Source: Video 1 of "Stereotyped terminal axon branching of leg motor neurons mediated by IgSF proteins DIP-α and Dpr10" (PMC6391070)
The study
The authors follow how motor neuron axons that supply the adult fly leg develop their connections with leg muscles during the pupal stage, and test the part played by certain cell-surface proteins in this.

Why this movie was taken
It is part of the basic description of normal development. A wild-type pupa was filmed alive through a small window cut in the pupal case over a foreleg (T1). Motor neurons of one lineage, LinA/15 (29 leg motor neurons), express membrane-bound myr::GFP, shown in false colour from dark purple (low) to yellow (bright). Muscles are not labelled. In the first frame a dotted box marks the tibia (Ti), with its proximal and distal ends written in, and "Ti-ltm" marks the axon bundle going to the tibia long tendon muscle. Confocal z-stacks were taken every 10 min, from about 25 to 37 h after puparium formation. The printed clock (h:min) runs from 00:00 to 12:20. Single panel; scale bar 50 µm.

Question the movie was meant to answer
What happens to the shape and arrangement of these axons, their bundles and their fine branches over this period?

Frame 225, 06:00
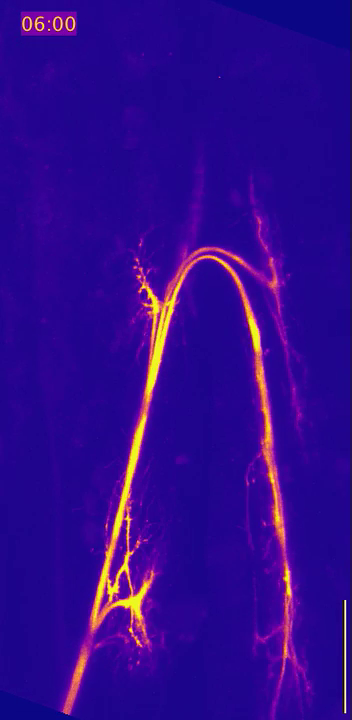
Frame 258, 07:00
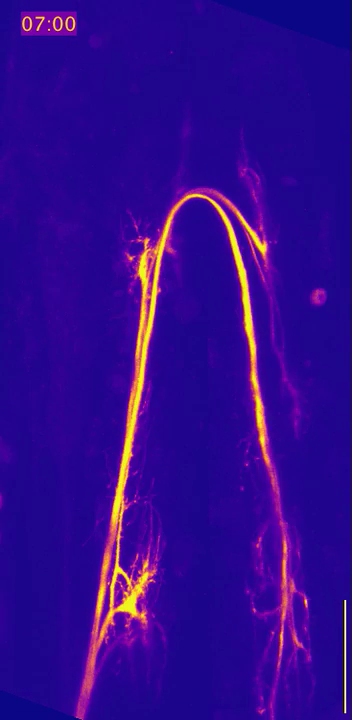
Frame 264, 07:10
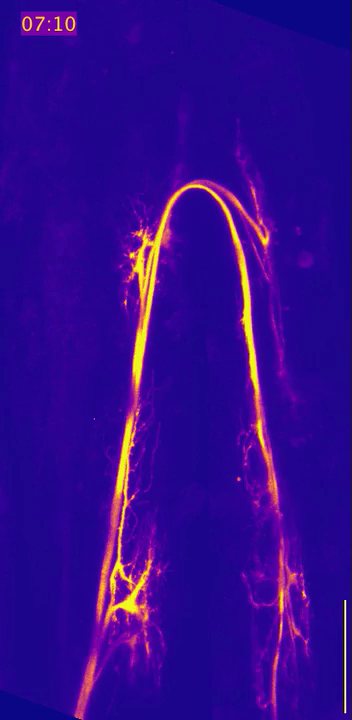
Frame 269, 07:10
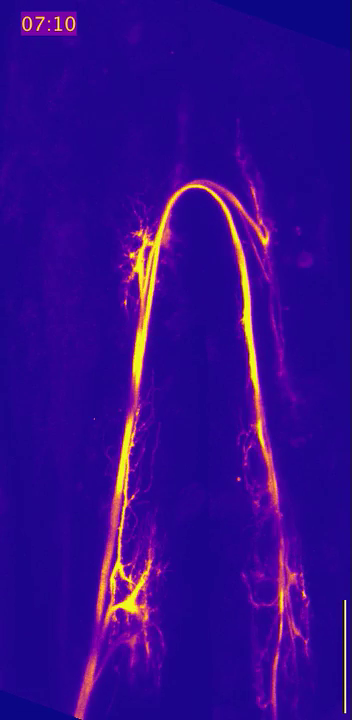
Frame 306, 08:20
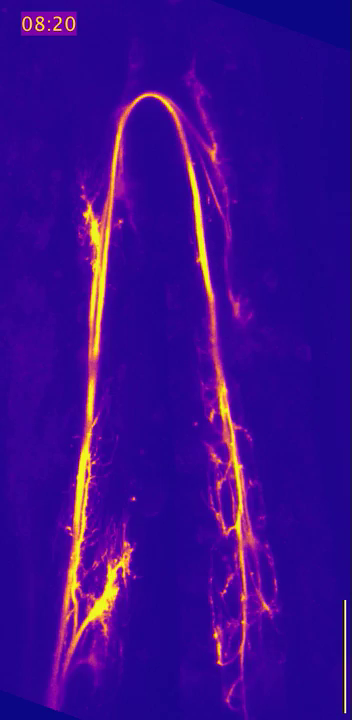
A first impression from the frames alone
The bend overtakes axon terminals that started ahead of it, so axons lengthen unevenly. Seen: about 05:00-08:20 the bend moves quickly away from the proximal femoral node, then slows. The proximal Ti-ltm tip lies roughly 35 µm beyond the crest early and at 05:10, but is about level with it by 12:20, while the Ti-ltm fork falls behind the crest. The tip of the femoral branch nearest the knee is also passed. The knee-branch-to-bend segment lengthens about fourfold (roughly 28 to over 100 µm), and the stalk to the Ti-ltm fork much less. Established: axons already attached to targets can lengthen as tissue grows. Inference: terminals are fixed to local tissue while the nerve loop is drawn past them, so axon is added mainly in particular segments.

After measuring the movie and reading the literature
Knee nerve loop outruns a femoral nerve branch
In one filmed fly pupa, the loop of motor nerve at the knee moved past a nerve ending in the femur as the leg lengthened, and over half of the added nerve length appeared in the stretch just before the knee.

What cannot be tested comes first. These are projections with unlabelled muscle and no marks along the axon, so true 3D length, anchoring and the site of growth stay open.

The motor nerve makes a hairpin at the knee. The first reader proposed that this bend overtakes terminals that began ahead of it and that axons lengthen unevenly. The femoral part is real in this animal, the tibial endpoint is wrong, and the general biology is already stated by the authors.

On the femoral side, the tip of the branch nearest the knee stays within about 22 px from 04:20 while the bend advances about 109 µm. The trunk between this arbor and the crest grows from 35 to 124 µm between 05:10 and 12:20. The stretch proximal to it grows from 112 to 155 µm and the crest-to-fork stretch from 21 to 41 µm. After 07:10 the knee stretch takes 67 of 82 µm. This comparison exists in 1 of 1 animal.

Several measurements go the other way. Before 07:10 the Ti-ltm stalk grew proportionally more than the knee stretch (2.0 against 1.6-fold), and the knee stretch was flat until 06:30. The arbor base shifted about 22 µm toward the bend. At 03:30-04:20 the femoral tip itself fell back.

On the tibial side the proximal tip loses more than half its lead, unevenly, but it is cut by the picture edge from about 10:50, so 'level' cannot be read. In Video 3, a mutant, the tip does go from about 31 µm ahead to 16 µm behind, under late debris: 1 of 2 movies assessed. The speed profile also contains a one-step field shift at 08:20.

In 2 of 2 movies with labelled cells the bend moves past or toward them: about 55-60 against 20 px here, and 145 against 30 px in Video 2. But the fork moves relative to such cells too, so not all terminals are fixed.

The best account, about 75% likely, is lengthening between attached ends during leg extension. Sliding, zipping of branch points and some tilt remain.

The paper says axons keep their connections while they elongate, and Figure 1A-B' displays the change. I found no plot of uneven lengthening, though Figure 6 supplement 1 and Figure 7 were not opened. Stretch growth of integrated nerves and lengthening from anchored tips are known. What is left as new is one measured example of a known kind.

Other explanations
1. Projection only, about 8%. For: depth is unavailable. Against: it needs about 119 µm of depth in a 35 µm segment and about 270 µm over the whole path, implausible with the loop sharp throughout (inference). A partial tilt share is open.
2. Terminals retract, about 10% as main cause; a real contributor before 04:30. For: femoral tip drops about 50-60 px at 03:30-04:20. Against: afterwards the tip stays put while the crest moves.
3. Sliding of nerve round the bend, or branch points zipping along the trunk, about 30% that this changes where length appears to be added. For: parallel strands at the knee branch from about 05:10 to 08:00. Against as sole cause: the total path grows 168 to 320 µm, unless axon is fed in from outside it.
4. Field shift: explains the 08:20 jump only.
5. Cropping: explains the 'level' endpoint in Video 1, not Video 3.
Percentages are my judgement; 3 can coexist with the best account.

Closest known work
Nearest: PMC6391070 (source, opened): same movie; states elongation with maintained target contact. Left as new: only the segment-by-segment measurement and the bend passing the femoral tip, in 1 animal.
PMC3223219 (opened by passages): stretch growth of integrated larval fly nerves after target contact; same principle, no knee loop or segment map.
PMC5561127 (opened by passages): zebrafish axons lengthen as cell bodies leave axon tips attached to the brain; same anchored-tip principle, different moving part.
PMC6035286 (opened by passages): leg elongation by matrix remodelling at 4-7 h APF; earlier, no nerves in the passages.
PMC8209334 (opened by passages): leg innervation; no extension dynamics found.
PMC4547500 (abstract only): axon stretch with body growth.
Seven searches gave no paper on the leg nerve bend passing terminals.

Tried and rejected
- Phase correlation by region: caught the 08:20 field jump, but locks on the fixed rotated border late; not used as tissue motion.
- 12:20 Ti-ltm tip as 'level': rejected, cut by the frame.
- Row-peak tracing: ambiguous; replaced by least-cost paths.
- Template match of the upper triangular cell at the first time point (09:10) failed (0.63, wrong place); tracks used from 09:20.
- 04:30 path in a check: node misplaced, left out.
- Videos 4 and 5: needed parts not visible.

